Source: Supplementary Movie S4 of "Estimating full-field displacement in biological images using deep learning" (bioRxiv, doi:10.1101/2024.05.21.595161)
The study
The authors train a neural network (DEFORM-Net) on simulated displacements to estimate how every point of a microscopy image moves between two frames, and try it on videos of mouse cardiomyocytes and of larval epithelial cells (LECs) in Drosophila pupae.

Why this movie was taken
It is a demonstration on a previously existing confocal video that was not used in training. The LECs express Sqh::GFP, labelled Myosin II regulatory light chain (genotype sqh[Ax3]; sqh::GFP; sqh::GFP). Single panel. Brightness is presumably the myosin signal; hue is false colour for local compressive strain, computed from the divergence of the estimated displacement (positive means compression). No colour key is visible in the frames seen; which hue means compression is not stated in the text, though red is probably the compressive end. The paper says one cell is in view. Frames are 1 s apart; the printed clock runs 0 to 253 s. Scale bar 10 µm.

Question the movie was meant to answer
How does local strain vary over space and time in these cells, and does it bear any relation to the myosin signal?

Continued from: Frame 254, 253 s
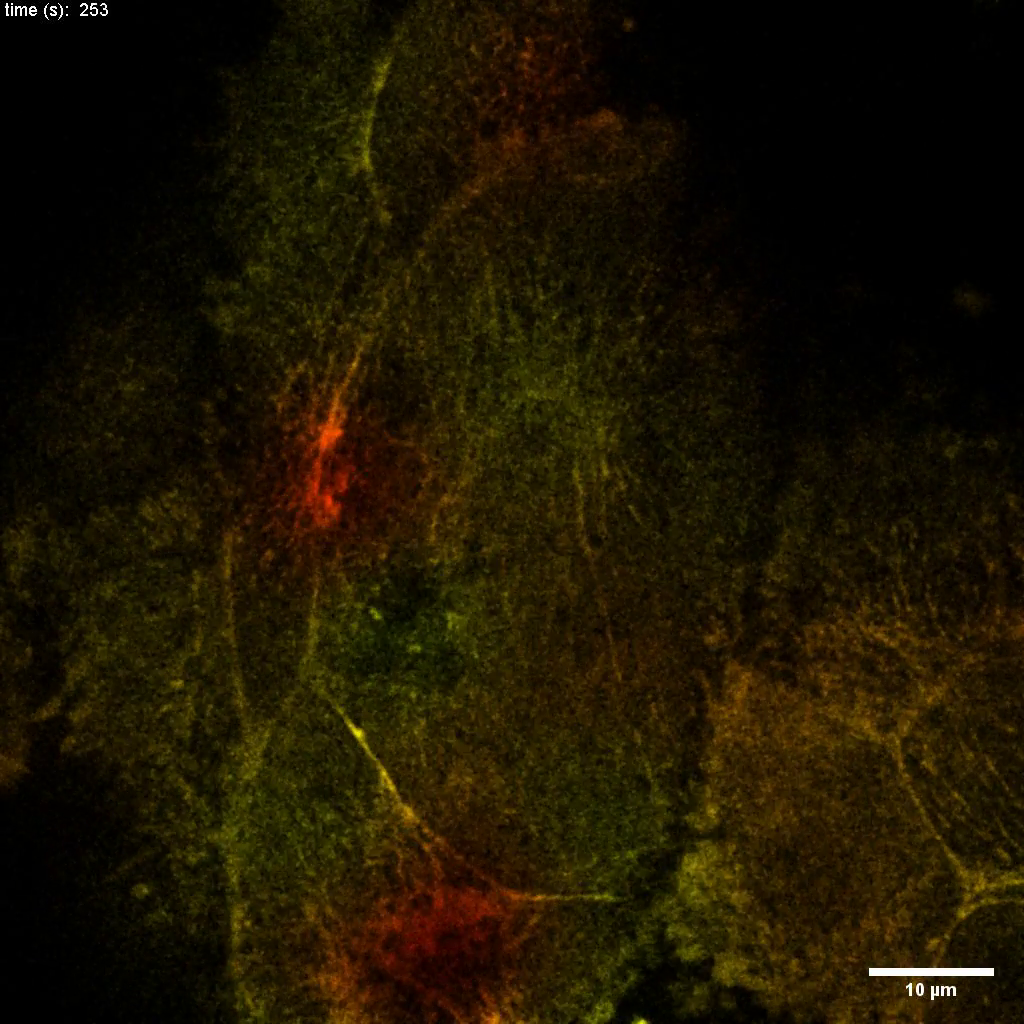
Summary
The larval epithelial cells contract their apical cortex in repeated local pulses. Myosin gathers in the medial network, the cortex compresses, then it relaxes as filaments disperse. In the central cell, a first pulse began at the lower border, upper end and lower middle in turn and dissolved by 42 s. A second spread through the middle, with a branch along the paired cables, and ended against the side border by 82 s. A third (85-131 s) overlapped a weaker fourth (110-131 s). Strong pulses followed at about 138-166 s and 180-214 s. A last one began at two sites by 208-219 s, fused by 226 s, moved up the cell and dispersed by 251 s. Medial myosin peaked about every 40 s (35-48 s), much faster than the 180 s published for actin foci in these cells (PMC7132776), perhaps because several sites fire in turn. Borders yielded by 1-4 µm at a time, often late. Neighbours pulsed too, out of step with the central cell. From other work, pulses reduce apical area in late constriction but not necessarily earlier, and some of these cells constrict without pulsing (PMC7132776). Rho signalling, the probable trigger here, was not imaged.

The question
Largely answered for this cell: strain is patchy, changes within seconds, and is related to myosin with an offset. Across the central cell, compression correlates best with myosin about 6 s later, and it fits the rate at which myosin is gained better than its abundance. At 70 s two equally bright patches have opposite strain (compressing by the paired cables, stretching in the lower middle); at 131 s stretching cortex still holds myosin. Compression usually precedes peak myosin and ends before its loss (52-68 s, 93-99 s, 185-198 s), though one focus brightened before shortening (139-143 s). Some lead is expected, because compression itself concentrates myosin, so the order does not show which causes which. Displacement arrows for the same recording converge where I call compression, which supports the sign. Brightness changes could still bias motion estimates, and single-frame strain flips beside the side border (141-147, 200 and 244 s), some near image jumps, should be ignored.

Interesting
1. Pulse sites move. The second and third pulses travelled toward the side border; the last reversed, re-entering cortex within about 30 s. Contracting zones moved at about 1-1.5 µm/s while the cortex flowed at only 0.2-0.4 µm/s, so these look like assembly waves. A Rho-actomyosin wave with brief refractoriness is possible. Fairly sure of the movement, unsure of the cause. Image a Rho sensor and F-actin with Sqh, and trigger Rho locally twice at varied intervals.

2. Neighbours share junctions mechanically. Compression spans them (lower border, 131 s; side border, 219 and 253 s), and the upper border swings outward each time the upper neighbour's myosin peaks (near 39, 68, 103, 140, 188 and 216 s), then returns. This could mean tension transfer or coordinated signalling. Fairly sure of the pattern, unsure why. Cut or relax one cell's network and follow the neighbour; label single cells to assign myosin.

3. The cell may be ratcheting smaller. The side border steps inward about 4.5 µm, mainly at 60-82, 145-170 and 230-245 s, with little return, and the lower border ends about 4-5 µm farther in, while the upper border mostly swings back and forth. Upper and lower borders converge, so tissue drift alone cannot explain it, but the paired cables shift 1.5-2 µm the same way as the side border, and part of the outline is unclear. Moderate confidence. Segment a junction marker for longer and compare area loss with pulse timing.

